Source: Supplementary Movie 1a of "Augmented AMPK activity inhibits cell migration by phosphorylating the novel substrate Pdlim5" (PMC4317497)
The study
The authors work on the energy-sensing kinase AMPK and on Pdlim5, a protein associated with the actin cytoskeleton, and test whether the state of one Pdlim5 residue, Ser177, matters for how cultured cells move. They use a mouse vascular smooth muscle cell line (from the thoracic aorta of a p53-knockout mouse), in which endogenous Pdlim5 is depleted by siRNA and replaced with an siRNA-resistant EGFP-tagged version: wild type (WT), S177A (cannot be phosphorylated) or S177D (mimics phosphorylation).

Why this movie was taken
It is one of three scratch-assay movies (a, WT; b, S177A; c, S177D). From the caption and file order this is the WT replacement; no label in the frames confirms it. Cells were plated on collagen-coated glass, scratched with a pipette tip 8 h later and filmed without AMPK activator. Single panel, DIC (transmitted light); the EGFP is not shown. One image every 5 min for 8 h in total. No clock or scale bar in the frames.

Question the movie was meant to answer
How do cells carrying WT Pdlim5 behave at a scratch over 8 h, as the reference for the two mutants?

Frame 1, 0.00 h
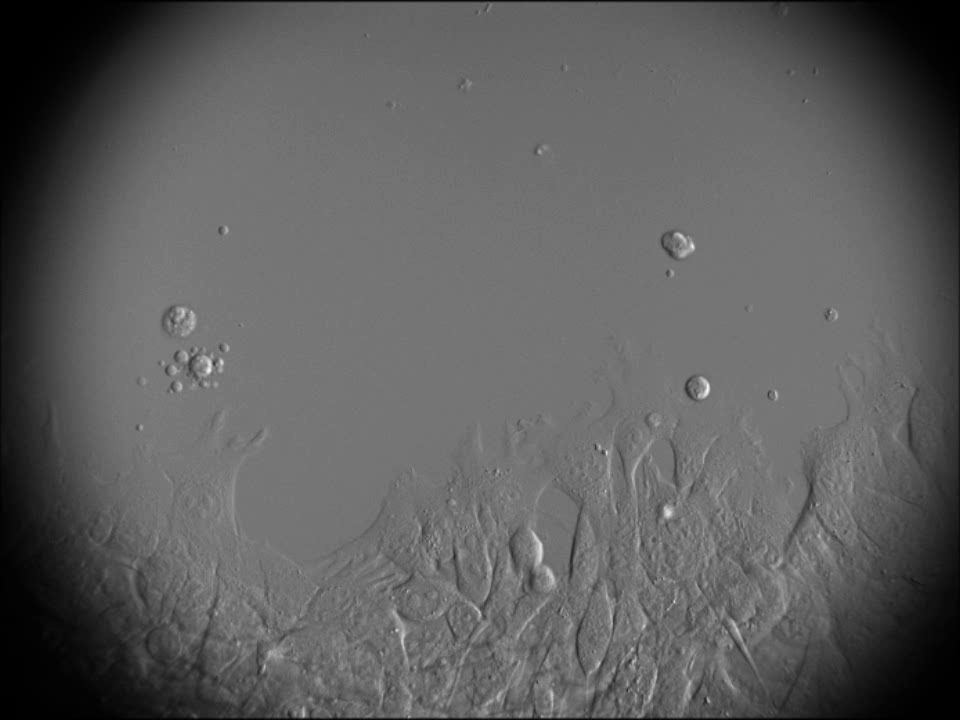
The system is a sheet of vascular smooth muscle cells on collagen, with one side opened by a scratch. In cells of this kind, a free edge relieves contact with neighbours. Rac and Arp2/3-driven actin assembly then pushes out a lamellipodium, integrins grip the collagen, and actomyosin stress fibres pull the body and rear forward. Pdlim5 is associated with this actin cytoskeleton, so the experiment asks whether the phosphorylation state of Ser177 tunes that cycle. Here the wild-type protein should keep a modifiable Ser177, with no AMPK activator added, setting the reference for the two mutants.

The margin cells already look polarised: several extend thin, ragged-fronted sheets into the gap, with their thicker, nucleus-containing bodies behind. Filming therefore probably began after the first spreading response. The front is uneven, with groups of cells projecting on either side of a deep bay whose smooth, concave border suggests an edge under tension. Behind it, cells are crowded and many are spindle-shaped, still touching their neighbours but leaving a few gaps. Two rounded, adjoining cells near the front could be recently divided or poorly attached; one frame cannot tell. The round bodies in the gap, one surrounded by small vesicles, are probably dislodged or dying cells.

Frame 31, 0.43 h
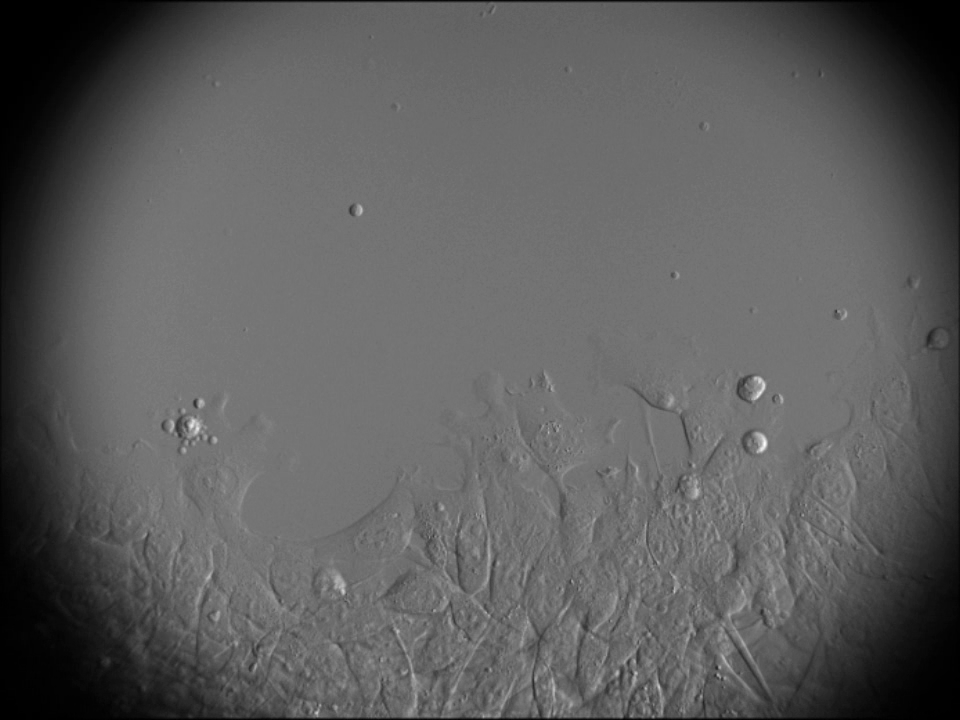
The wild-type front is converting protrusion into traction and cell displacement. The foremost cell shows this best: its ragged projection broadens into a thin fan, most likely built by branched actin, while the cell body comes forward. Between 0.28 and 0.35 h its connections to the cells behind abruptly thin to a few tethers and its rear becomes a smooth, concave edge, suggesting that actomyosin pulled faster than trailing contacts could release. The fan's outer limit gains little, so this is mostly the body catching up. Beside it, another group pushes its margin farther into the gap.

Behind the front, the two rounded cells flatten and the neighbouring space fills within about 0.3 h, so they were viable and attaching, possibly after division, though no division was seen. At the bay, a broadly spread cell now helps form the taut rim, whose floor has advanced slightly. Loose round bodies drift long distances, even over the sheet, so their movement is passive rather than crawling.

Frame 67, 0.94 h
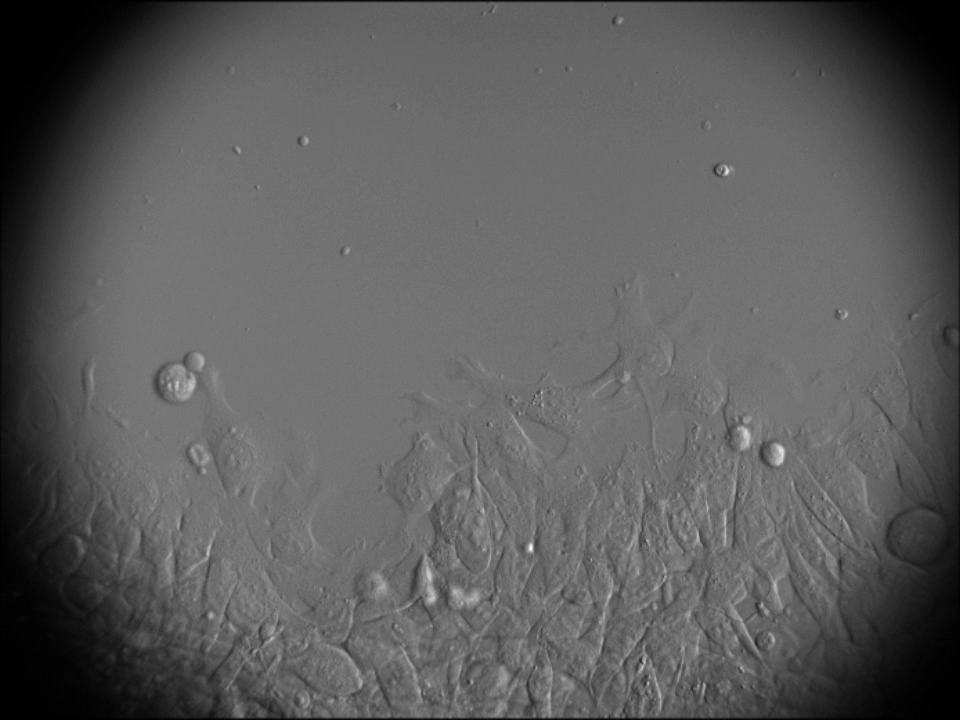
The wild-type sheet advances by extending new protrusions and remodelling tension at its edge, while one cell behind the front divides and another rounds up. The foremost cell now gains new ground: from about 0.68 h its fan splits into several pointed lobes reaching farther into the gap, and its body follows, still trailing a long, thin tether. Actin assembly there is probably outpacing retraction again.

The bay's taut rim gives way between 0.60 and 0.68 h as the broadly spread cell draws into a compact, ruffled shape on one flank, probably because its adhesions released under contractile load. The opposite flank spreads a thin lamella inward, so the bay narrows from its sides while its floor hardly advances.

Just behind it, a diamond-shaped cell rounds up by 0.51 h, stays spherical, then pinches into two between 0.77 and 0.85 h. This is mitosis, with adhesions loosened and the cortex stiffened, as in other adherent cells. Far along the leader's side, a very large spread cell pulls away from its neighbours and is round by 0.85 h, about 1.5 times the diameter of the first. It is probably entering mitosis too, and its size might reflect extra chromosomes, which p53 loss can permit. Division and migration therefore coexist, but one division contributes little to this early advance.

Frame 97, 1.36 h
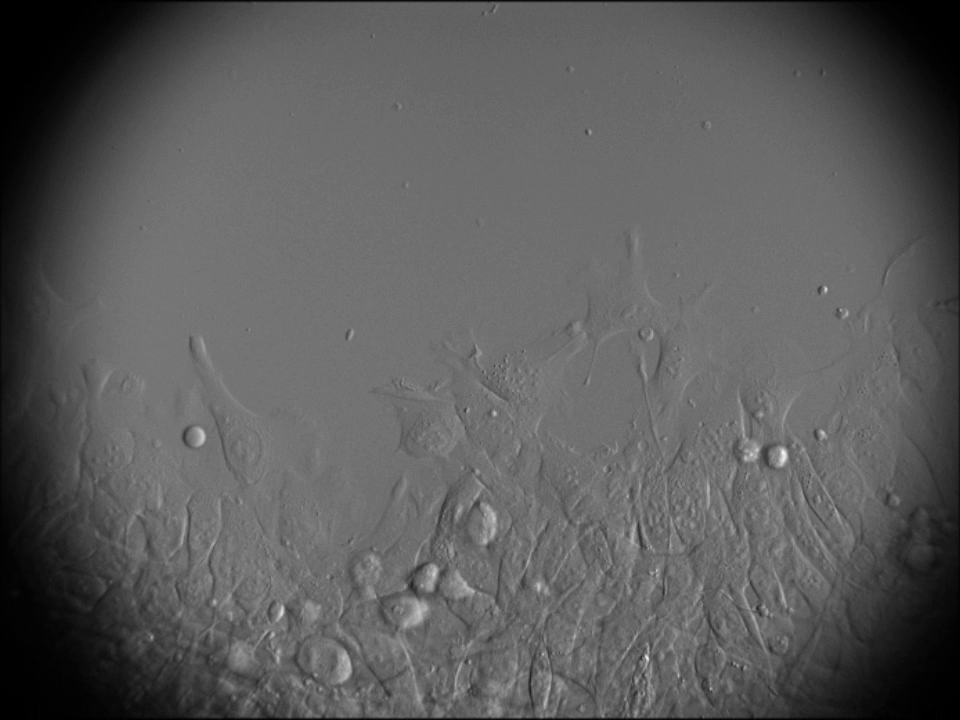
Wild-type margin cells are now moving partly as individuals, gaining ground as their rears release and the body catches up. The compact, ruffled cell beside the bay shows the cycle. It extends gapward by 1.29 h, then its stretched rear withdraws by 1.36 h, leaving it broad-fronted with the nucleus farther forward. Its earlier compaction was therefore temporary, and contractility probably drives this recoil as rear adhesions fail. Another margin projects a lamella where it left, so vacated space invites new protrusion.

On the opposite flank, a cell draws out a narrow, blunt-tipped process, a strongly polarised shape. The foremost cell also advances its tip, but thin tails remain and the cell-free space behind it widens, so traction is outpacing replacement by followers.

Far along the leader's side, the very large round cell shows a bar across its middle at 1.02–1.11 h, probably the chromosome plate, pinches by 1.26 h and blebs by 1.35 h, so its rounding was mitosis. Behind the bay, the first pair of daughters stays compact half an hour after furrowing. Several cells near them round, including the large oval cell beside the ruffled one; they may be entering mitosis or contracting as adhesions loosen.

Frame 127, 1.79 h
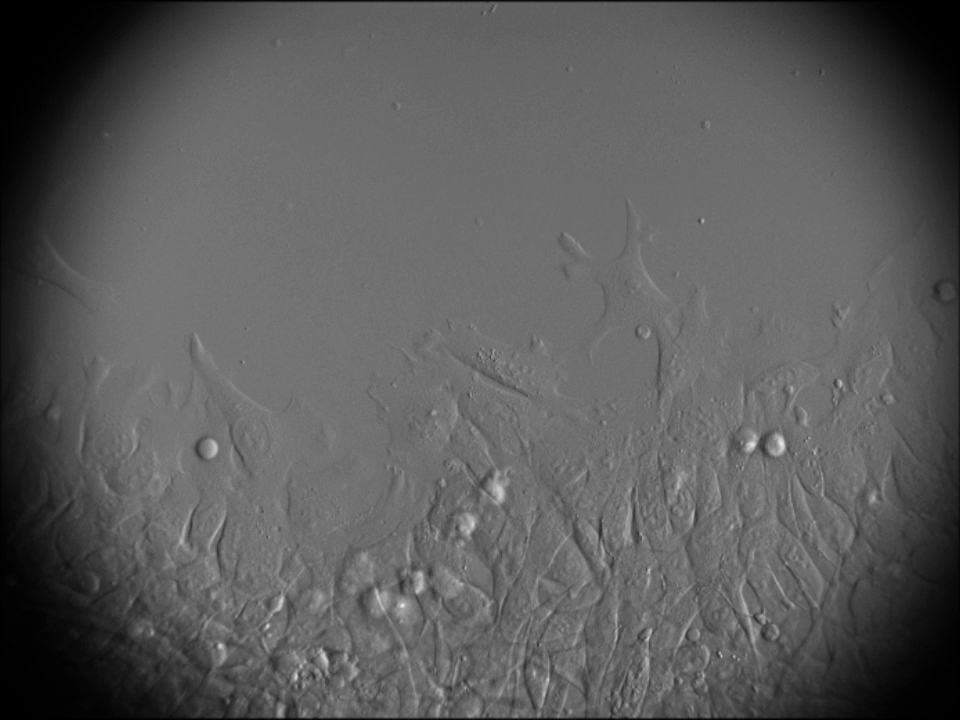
Several wild-type cells behind the bay are dividing while thin lamellae begin to close the bay itself. The large oval cell beside the ruffled one stays rounded until 1.65 h, elongates and furrows by 1.72 h, and is two separate, knobbly bodies by 1.79 h, which resolves the earlier ambiguity in favour of mitosis. Cytokinesis probably relies on a contractile actomyosin ring; the blebs suggest cortical pressure before the daughters respread. A deeper round cell is already dumbbell-shaped at 1.43 h, then blebs vigorously, and a third round cell, beside the first daughters, becomes two bodies by 1.79 h. Those first daughters are themselves still mostly compact, so readhesion can be slow.

The cells at the bottom of the bay spread thin, ruffling lamellae into it, and its floor moves clearly gapward after about 1.3 h.

At the front, the foremost cell loses its side bridge to the granular neighbour by 1.43 h, opening the enclosed space to the gap. Its tip lengthens at the same time, then largely holds, while a ruffled side lobe appears by 1.72 h, so protrusion is now exploring a second direction. The former bay-flank cells fold up ridges, then spread into ragged lamellae. The blunt process hardly advances, so polarised shape alone does not ensure progress.

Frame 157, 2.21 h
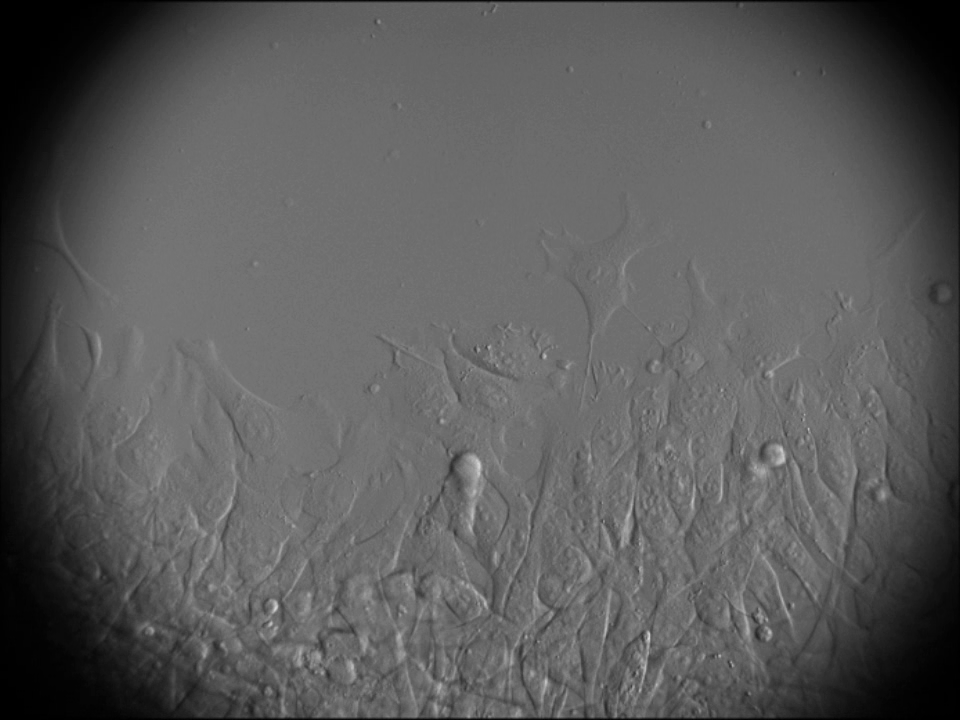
The wild-type front is redirecting its leader cell, while recent daughter cells behind it begin to respread. The foremost cell's original tip gains almost nothing, but its nucleus-containing body moves toward the newer side lobe, which broadens into a spiky fan. By 2.07–2.21 h its wide contact on the opposite flank has thinned to a fine tether, leaving one main tail anchored behind. Contractility probably pulls the body toward the better-anchored protrusion as the other side releases, so this is reorientation more than advance. A neighbour sends out a new pointed process, and the blunt process nearer the bay widens at its tip without extending.

Near the bay, the oval cell's two daughters lose their blebs by 1.86 h; one then elongates and flattens while its sister is still round, so readhesion is not synchronous. The first daughters have flattened only by about 2.0–2.1 h, more than an hour after their furrow. The deeper blebbing cluster resolves into smoother, rounded bodies, which favours division over death, although they have not yet clearly spread. Cells behind the bay elongate toward the gap as thin lamellae continue to cover its floor.

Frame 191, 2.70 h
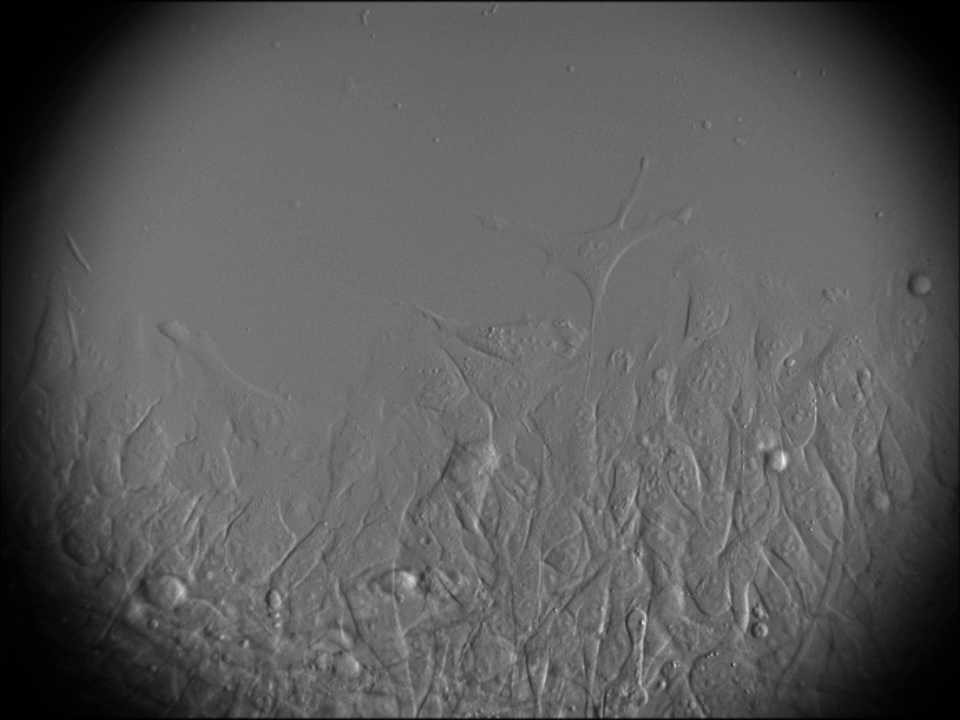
The wild-type leader cell is exchanging its spiky fan for branched polarity. Its forward tip lengthens by 2.37 h, and by 2.45 h arms point to either side as well; by 2.70 h three slender, blunt-ended arms radiate from a body that has moved farther into the gap. Concave membrane between the arms suggests that their tips hold while actomyosin pulls the intervening lamella inward. The last side tether is gone by 2.30 h, but the tail persists, so rear release still lags.

Followers begin to fill the space behind it, and the neighbour's pointed process gives way to a broad lamella. The granular cell withdraws its ruffled front and sends a narrow process toward the bay, so its protrusion is redirected along the margin.

The slower daughter stays round until 2.37 h, then spreads with a ruffled edge. Deeper in the sheet, a cell rounds by 2.37 h and two adjoining bodies appear by 2.45 h, later flattening; this is probably division, though such brief rounding leaves overlapping, contracting cells possible.

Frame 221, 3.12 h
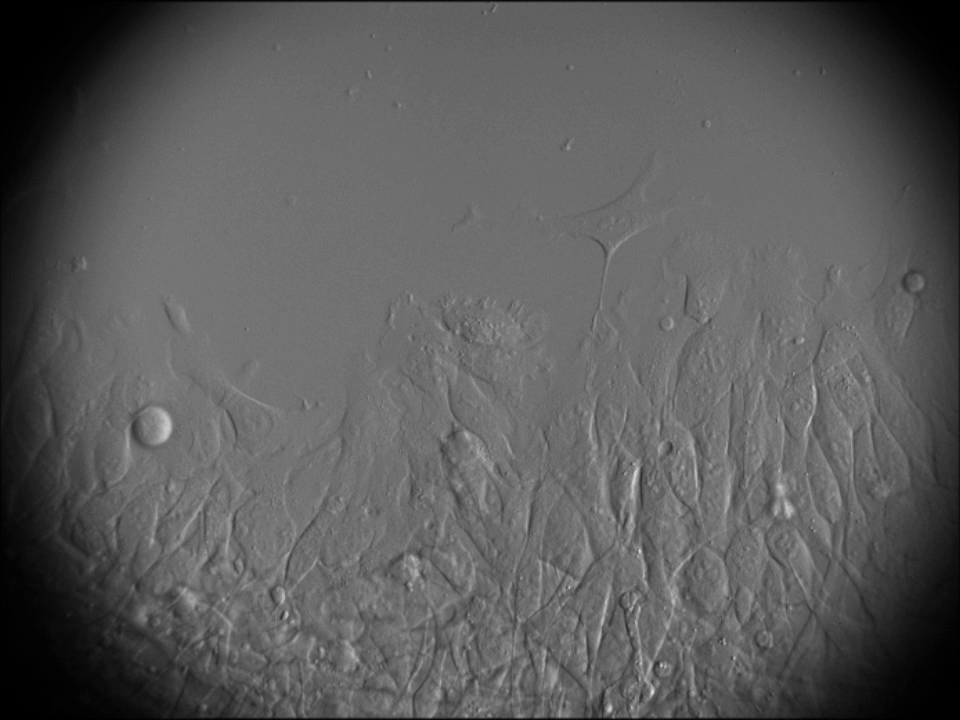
The wild-type margin cells are replacing stretched processes with broader protrusions, and adhesion release lets one of them change shape abruptly. The granular cell keeps its narrow process until 2.98 h, then by 3.05 h recoils into a compact, folded body; by 3.12 h it is respreading with ruffles along its gapward rim. Actomyosin tension probably outlasted its end adhesions, after which Rac-driven actin assembly resumed over a wider front. The redirected process noted earlier was therefore short-lived.

In the leader, the forward arm widens at its base and the side arms thin as the body edges forward, so polarity is shifting back toward the gap. Its tail still holds. Followers to that side push broad lamellae farther out, narrowing its lead.

Beside the bay, a spread cell rounds up by 2.91 h, initially with angular corners, and is nearly spherical by 3.05 h. Mitotic entry is likely, but no furrow is visible yet, and detachment remains possible.

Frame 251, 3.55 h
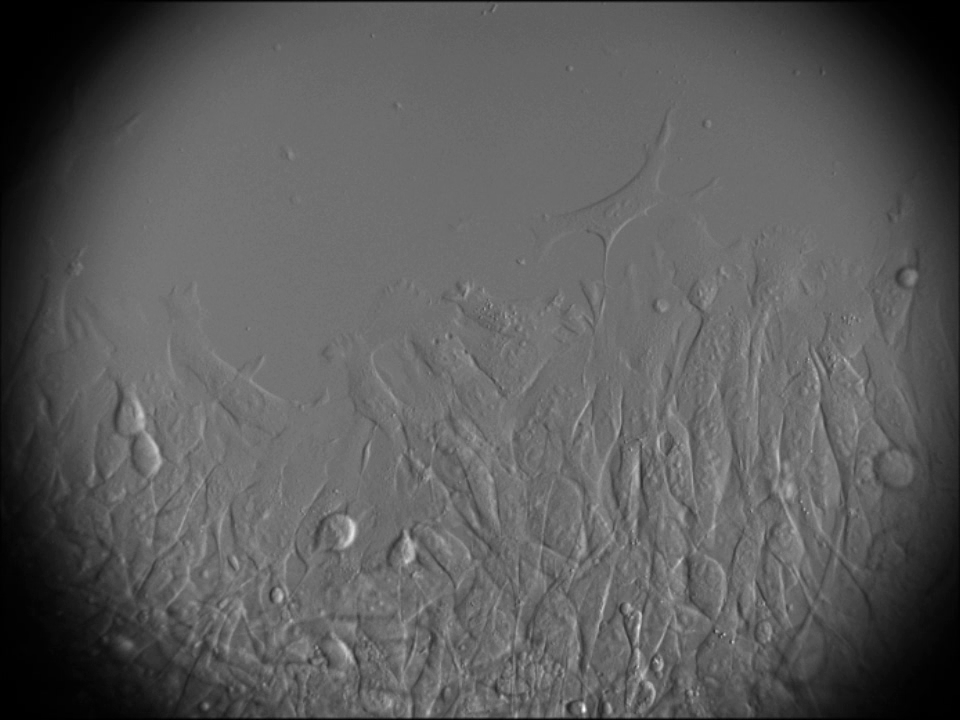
Wild-type cells keep dividing while the front advances, and the rounded cell beside the bay resolves as mitosis. It stays spherical until 3.26 h, furrows at 3.33 h, is two blebbing bodies by 3.40 h, and by 3.55 h the daughters are smoother and tapering as they begin to reattach. From 3.33 h a broad cell behind the bay draws in its margins and is nearly round by 3.55 h; another rounds deep in the sheet on the leader's side. Both are probably entering mitosis, though no furrow shows yet.

At the bay, a cell pushes a ruffled front gapward from 3.33 h, and the taut tail behind it has shortened by 3.55 h, consistent with actomyosin-driven rear retraction. The granular cell flattens again, so its recoil was temporary, and a ruffled lamella now spreads beside it.

The leader's forward arm lengthens clearly, mostly after 3.33 h, supporting renewed gapward polarity. Its body moves little and its tail still holds, while followers close in from behind.

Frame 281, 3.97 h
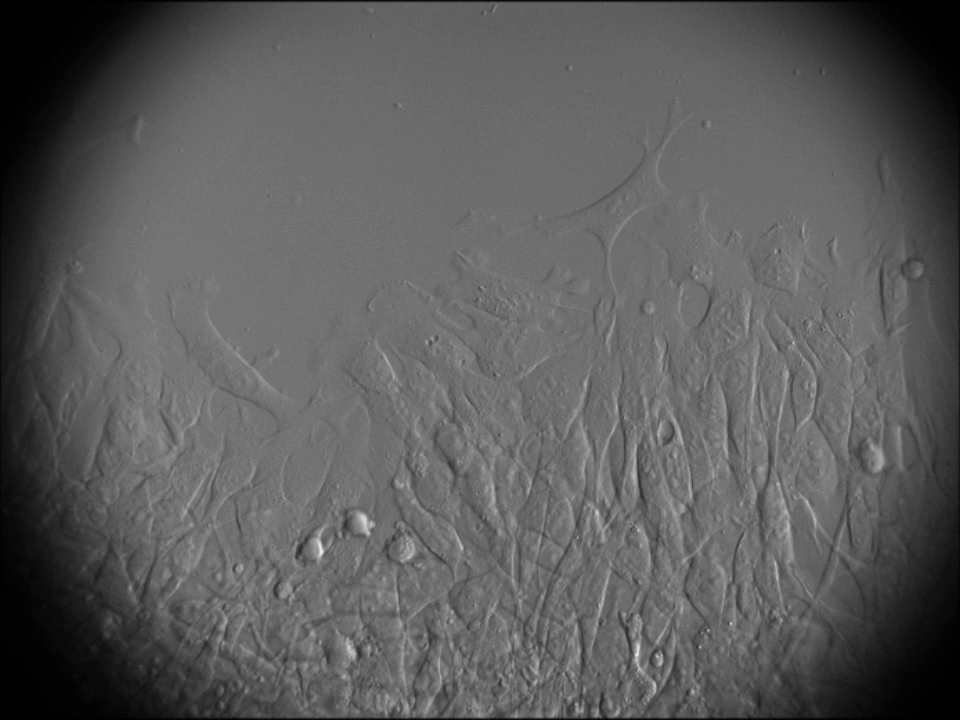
Wild-type cells are completing two divisions and respreading from another while the leader's protrusion splits. The broad cell behind the bay stays spherical until 3.76 h, elongates with blebs by 3.83 h, and is two blebbing bodies by 3.90 h, confirming mitosis. They are farther apart by 3.97 h, apparently still joined by a thin bridge. The round cell within the sheet on the leader's side also divides: it is a sphere at 3.63 h and two bodies by 3.70 h. One of these daughters flattens by about 3.9 h while its sister remains a compact ball, so sisters again readhere at different times. The earlier daughters beside the bay flatten mostly between 3.69 and 3.83 h, rebuilding adhesion within half an hour of furrowing. A smaller neighbour contracts into a granular ball, either entering mitosis or dying.

The leader's single forward tip becomes several thin prongs by 3.97 h, with little net gain; actin assembly is probably being shared among competing sites. Its tail curves but holds. Followers' lamellae spread around its base, and the granular cell's group sends a ruffled lamella gapward, narrowing its lead. At the bay, the ruffled front folds back, then a thin lamella reoccupies that flank, so the floor barely moves.

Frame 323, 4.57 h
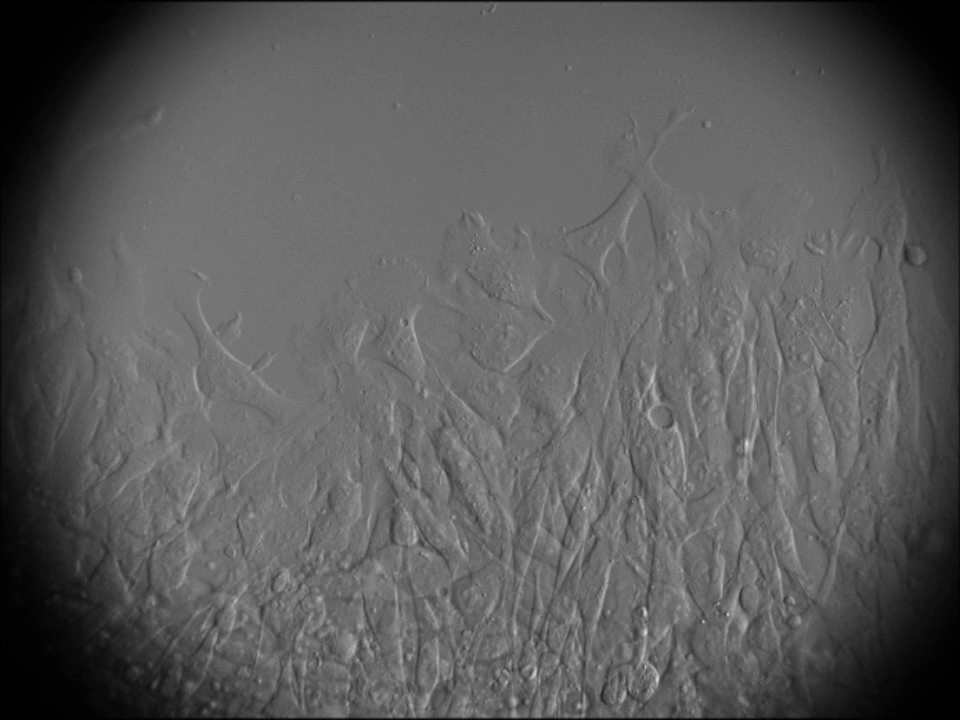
The wild-type front is closing up behind its leader, as followers gain ground while the leader stalls. The leader's pronged tip makes almost no net gain, but by 4.47–4.57 h its rear is shorter and broader, with the body drawn toward the sheet side and its long arm still forward. A follower pushes a pointed process up to, and apparently across, that arm, so the lead is nearly lost. Traction between opposed adhesions probably holds the leader in place.

The granular cell moves gapward behind a ruffled lamella. Beside it, on the bay flank, cells rearrange after 4.37 h and spread a broad, scalloped fan, consistent with renewed branched-actin assembly. The opposite flank's blunt process thins to a curved spike without advancing.

Behind the bay, the daughters taper and flatten by about 4.4 h. The nearby granular ball becomes wedge-shaped without furrowing, so neither mitosis nor death is supported. On the leader's side, the compact daughter also flattens by about 4.3 h, several hundred seconds to half an hour behind its sister, completing that division's return to adhesion.

